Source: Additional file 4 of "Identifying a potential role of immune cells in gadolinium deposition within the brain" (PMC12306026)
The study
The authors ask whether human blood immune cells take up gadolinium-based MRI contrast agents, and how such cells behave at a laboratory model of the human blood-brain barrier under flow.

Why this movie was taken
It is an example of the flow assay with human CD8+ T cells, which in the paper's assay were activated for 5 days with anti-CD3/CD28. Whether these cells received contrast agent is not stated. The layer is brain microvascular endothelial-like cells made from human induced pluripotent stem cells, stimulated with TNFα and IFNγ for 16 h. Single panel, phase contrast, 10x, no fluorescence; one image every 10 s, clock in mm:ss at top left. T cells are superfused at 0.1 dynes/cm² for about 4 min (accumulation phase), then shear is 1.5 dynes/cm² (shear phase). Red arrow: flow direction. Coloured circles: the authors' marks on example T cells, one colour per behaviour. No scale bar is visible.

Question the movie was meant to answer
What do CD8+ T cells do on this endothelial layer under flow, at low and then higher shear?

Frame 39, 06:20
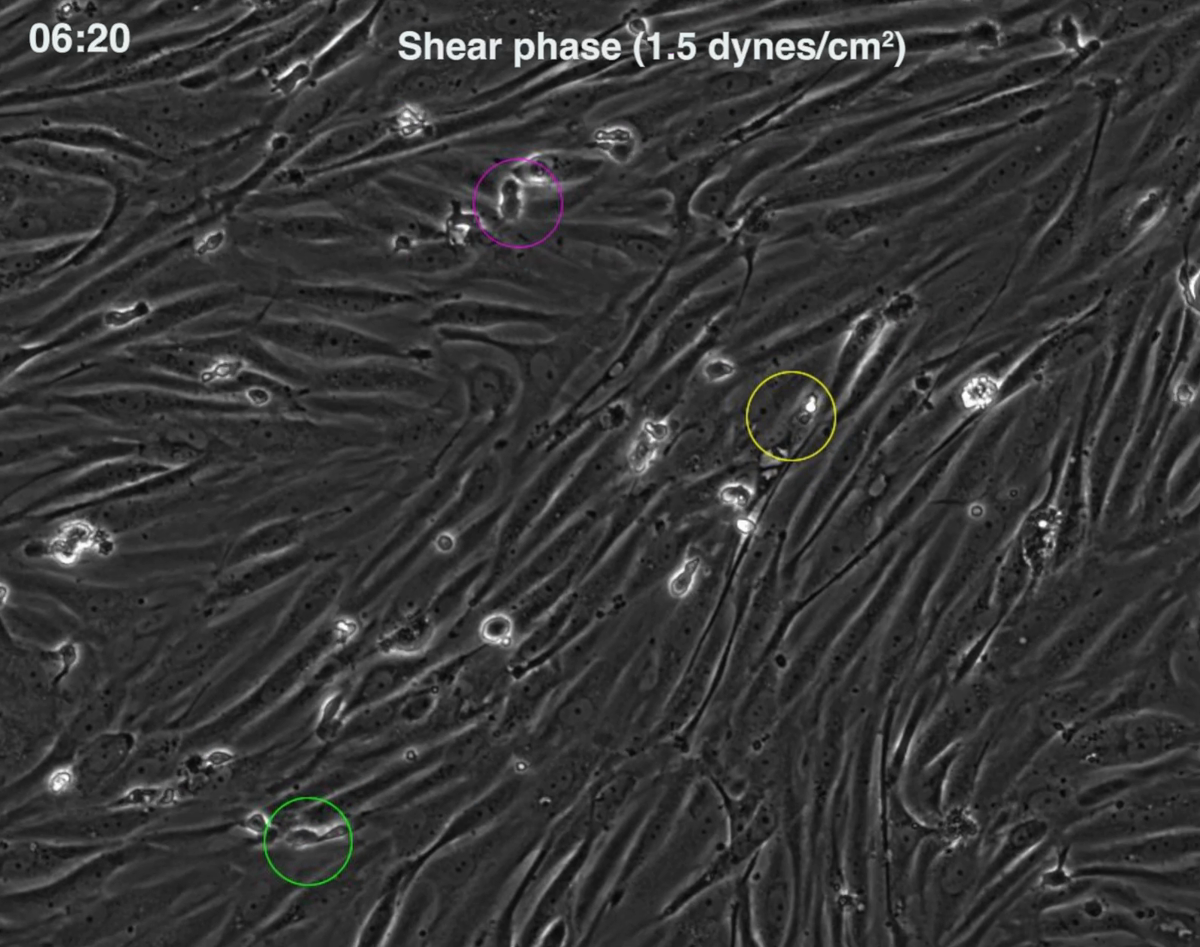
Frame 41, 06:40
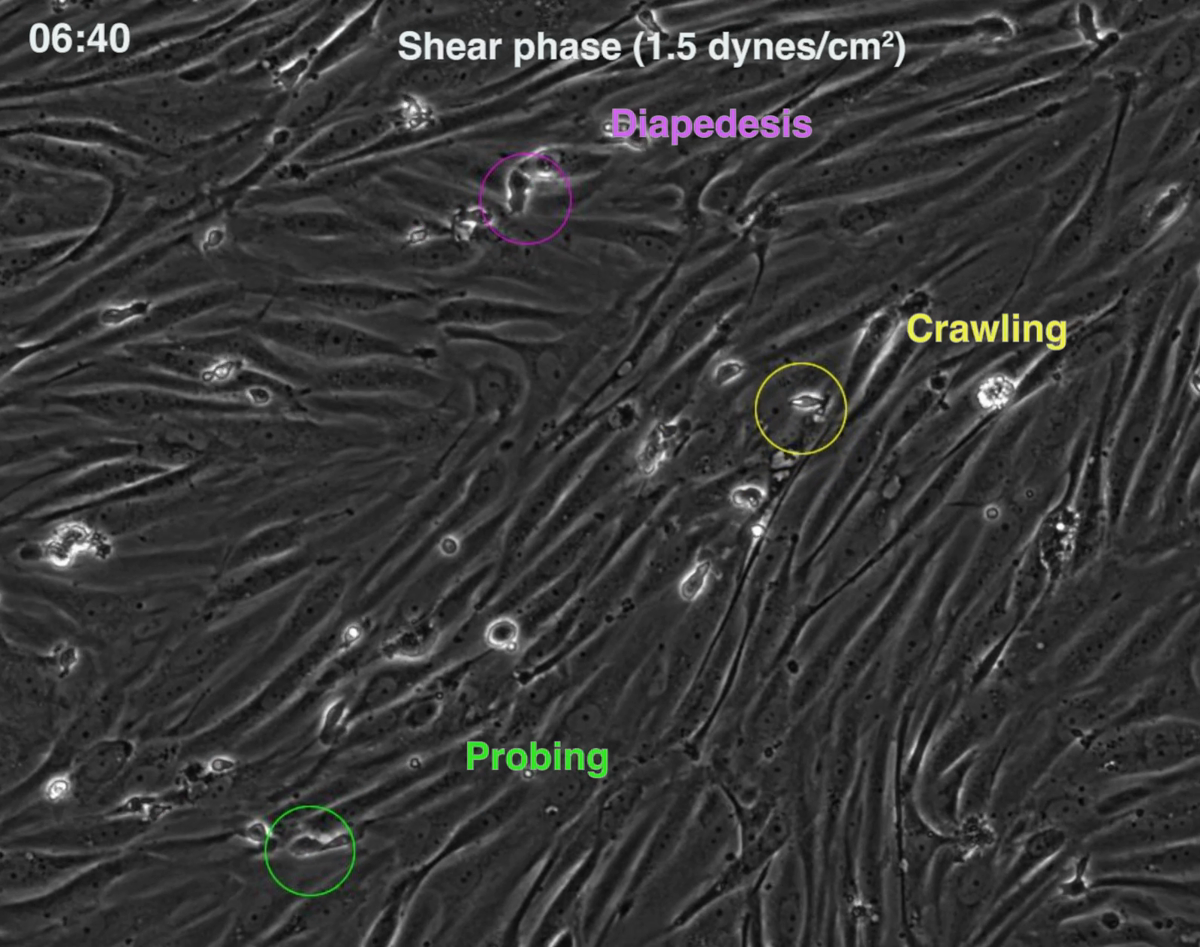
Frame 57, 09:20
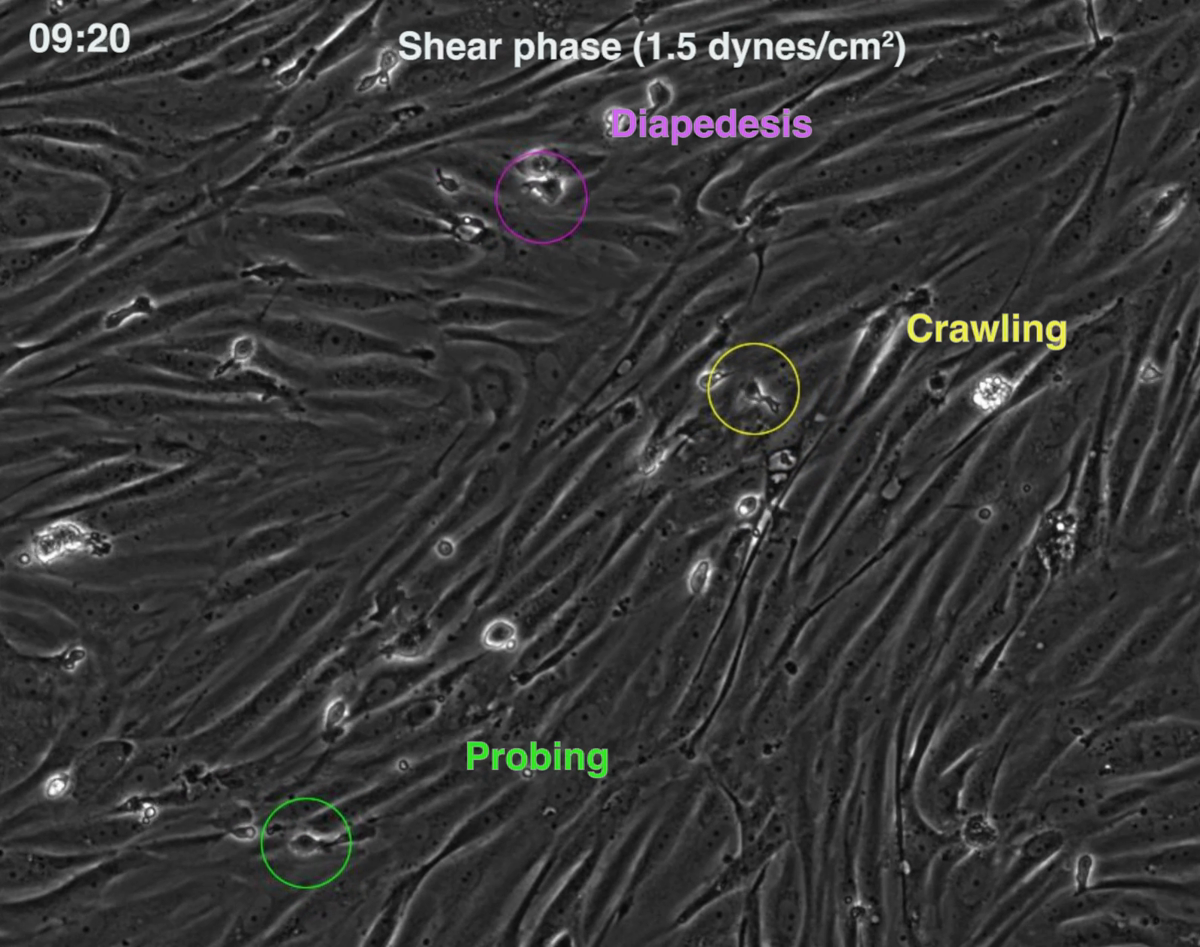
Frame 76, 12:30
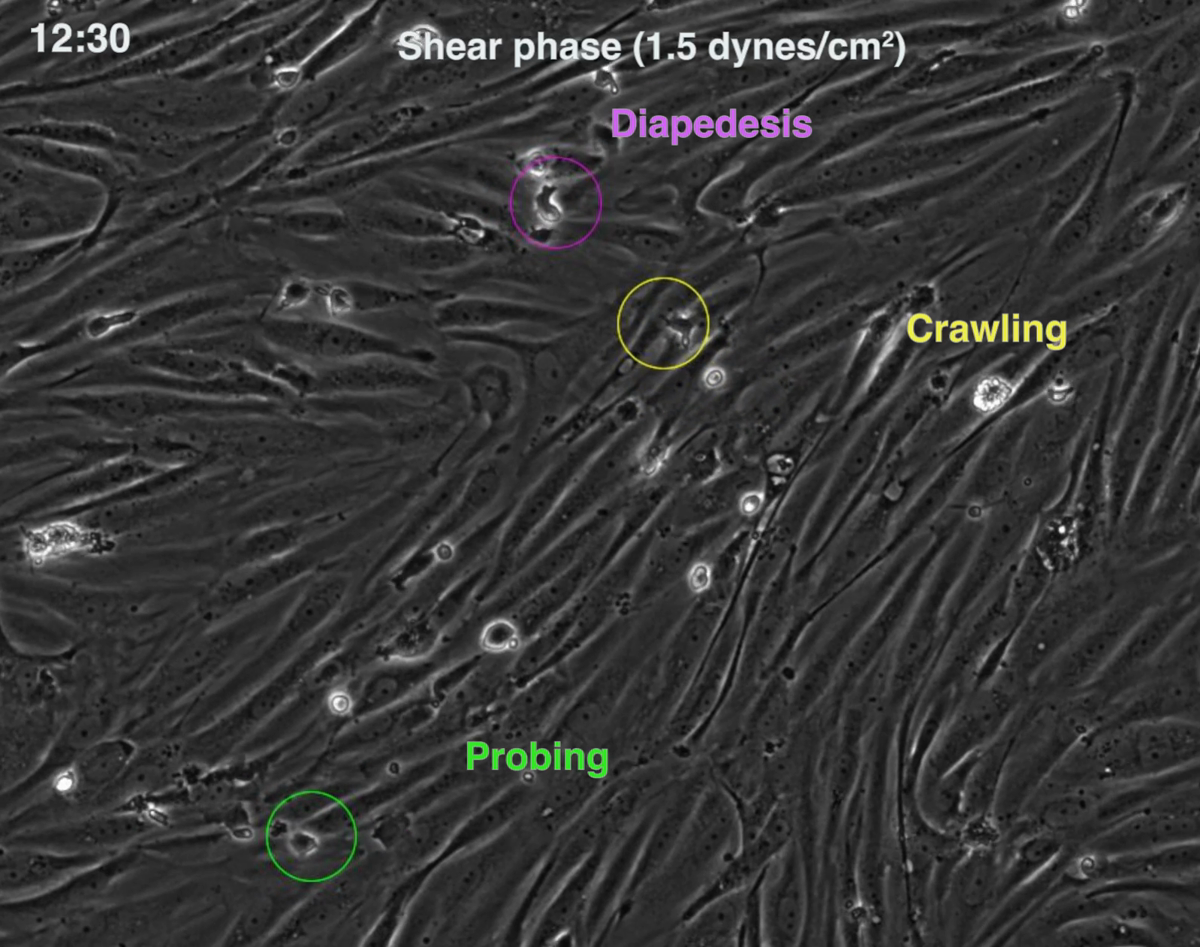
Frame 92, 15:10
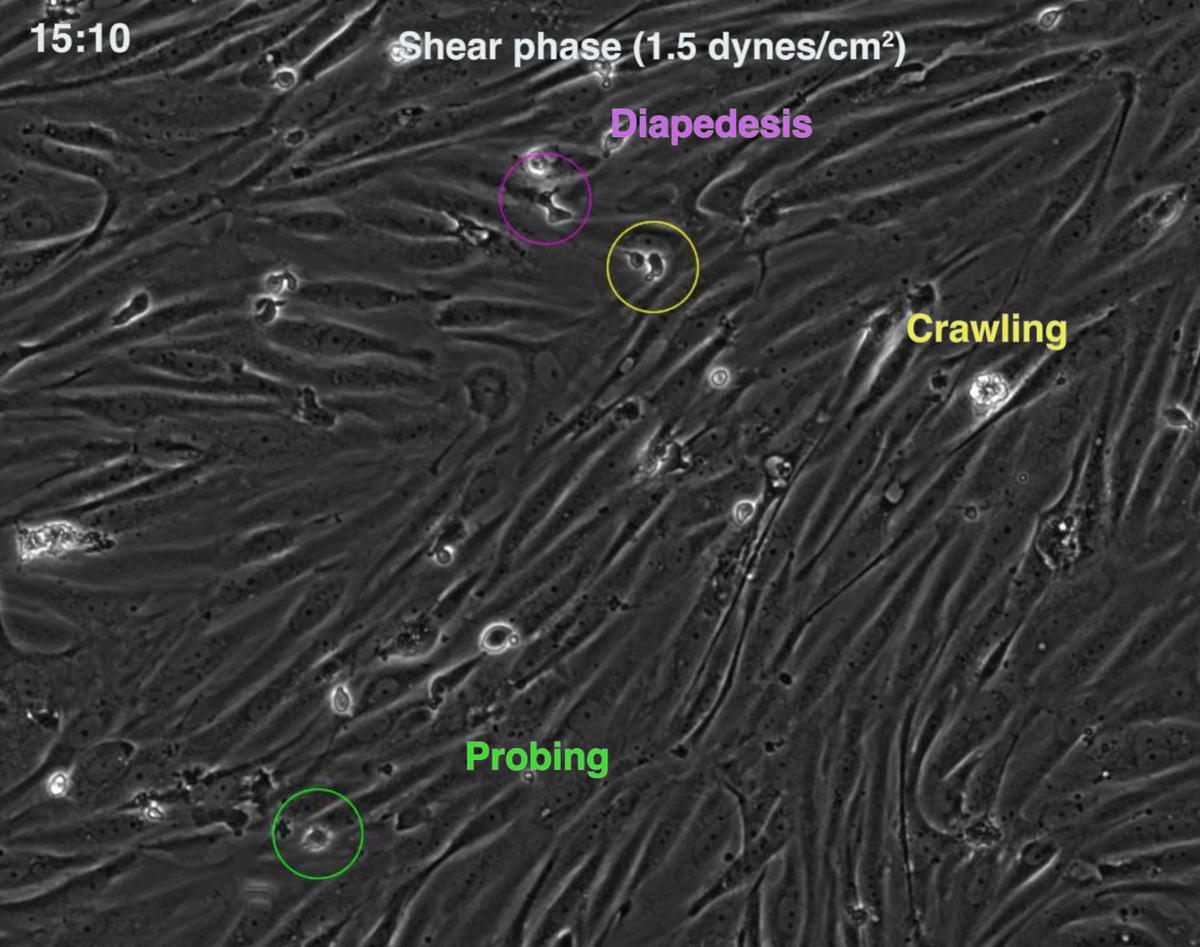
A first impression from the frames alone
The crawler meets a held bright T cell as a dark body, and a dark body leaves on the other side while a bright cell stays in place. In the close-ups the circled cell turns dark at about 09:20-09:30 (frames 57-58) and overlaps the bright neighbour at about 10:00-10:40. By 11:10-11:50 a dark body lies on the far side, and a bright cell remains where the neighbour was. There are two readings. The crawler may have passed under the neighbour, possibly beneath the endothelium, and its later bright rim (about 14:20) would then mean it returned to the top. Or the two cells exchanged identities, so that the 'crawling' track joins two cells. The first would be two-way passage of the layer. The second would change the reported travel distance. Flattening on top and squeezing past the neighbour is the plainest alternative. Depth and identity are inferred.

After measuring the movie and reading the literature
A crawling cell walks around its neighbour
In one encounter followed through 17 of 17 frames, the circled immune cell turns dark and walks around the outside of a bright, nearly stationary neighbour, so the images speak against an identity swap or a pass under that neighbour, but they cannot show whether the dark cell is partly beneath the endothelium.

Two tests this question needs cannot be run here: no junction label or z-stack gives depth, and no colour label gives identity. There is also only one encounter, in one recording.

White blood cells on a vessel layer look bright-rimmed in phase contrast when tall, and dark when flat or beneath the layer. The first reader saw the circled crawler darken, meet a bright neighbour, and a dark cell leave on the other side, and asked whether it had passed under or the two cells had been confused.

At original resolution the path is plain. The crawler's front darkens at frames 57-58. It touches the neighbour's lower right edge, slides along below it, rounds the left side and leaves upwards by frames 70-73. The dark core was found in 17 of 17 frames; 16 of 16 steps turn the same way around the neighbour, about 214 degrees in all; the centres stay at least 20.9 pixels apart; and the neighbour's centre stays within 7 pixels. The field is steady and no frame is repeated. Against this reading: the edges touch at frames 60-65, the mask cannot report overlap with the halo, and the brightness between the centres partly measures that halo. The authors' circle sits nearer the neighbour than the crawler at frame 63.

What is seen, then, is a path around the neighbour. What is untested is why the cell is dark and at what depth. The authors' laboratory takes dark T cells to be beneath the endothelium, and incomplete and reverse crossings are described. On the other side, the circled cell is bright-rimmed again later, and one lone crawler in the second recording also changes between bright and dark, though by eye only: my count of dark pixels did not separate the phases. I favour shape change on top, at about 60%.

An identity question does arise later. At frames 93-98 another cell meets the crawler, the outlines merge at frame 94 and two bodies part by frame 105. The authors' circle follows the upper one; that is plausible but unproven. The paper's flow figure and the S6 legend report behaviour fractions, not distances.

A caveat: this movie and the one captioned as monocytes are the same recording in 11 of 11 sampled frames, as are the PBMC and CD4+ movies. There is no independent repeat, and the cell type cannot be fixed from the files.

Overall, the dark turn is real; the swap and the pass beneath the neighbour are not supported; what remains is ordinary crawling with known ambiguities.

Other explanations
1. Passes directly under the neighbour: about 3%. Against: path goes round it, centres at least 20.9 px apart. For: edges touch at frames 60-65 and the mask cannot show overlap within the halo.
2. Identity swap at frames 56-73: about 3%. Against: core followed in 17 of 17 frames, neighbour centroid within 7 px. For: 10 s sampling, no labels, off-centre circle.
3. Partial or full diapedesis with return, unrelated to the neighbour: about 35%. For: darkness with tail still outlined; laboratory convention. Against: authors label the cell crawling; it becomes bright-rimmed later. Cannot be excluded.
4. Video artefact: under 2%.
5. Later identity ambiguity, 1 event at frames 93-98 (15:20-16:10), outside the frames given: a second dark cell from beside the magenta circle meets the crawler (frames 86-92), the outlines merge at frame 94, and two bodies part by frames 104-105, a dark one above and a bright one near (655,272). By eye only, not tracked. The authors' circle follows the upper one; probably right, about 65% (inference). So the same-cell claim here covers frames 57-73 only, and the later bright rim at frames 86-92 precedes this merger.

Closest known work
Nearest opened: PMC11999694 (passages read), UFMTrack, a T cell flow assay on mouse brain endothelium; it treats merging and crossing tracks as a tracking problem and defines uncompleted and reverse transmigration. Same: both issues raised here. Differs: mouse endothelium, automated. Nothing of biological substance is left as new.
PMC3560242 (passages read): phase-bright T cells crawl on top, phase-dark beneath. Differs: CD4+ cells on mouse endothelium.
PMC5810271 (passages read): 11 of 40 T cells starting to cross withdrew their protrusions; flattened crawling beneath endothelium; cites reverse passage. Differs: DIC and interference reflection, which inform on depth.
PMC8121105 (passages read): diapedesis scored with labelled junctions. Differs: has the label missing here.
PMC10229608 (not opened, abstract): CD8+ crawling and diapedesis under flow. Differs: tests antigen presentation.

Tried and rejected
Two trackers failed and are not used: a local-noise threshold found no dark body in any frame; a median-subtraction tracker picked the neighbour's old tail at frames 57 and 61 onwards. Dark pixels inside the authors' circle did not separate dark from bright phases (about 4-17% in the circle; background 4.5-20%, 5th-95th percentile). That test came out against a brightness time course, so flicker rests on viewing by eye. MOESM5 was tried as a repeat and is the same footage. The earlier wording that a bright strip proves separation is withdrawn: the measure includes the neighbour's halo.

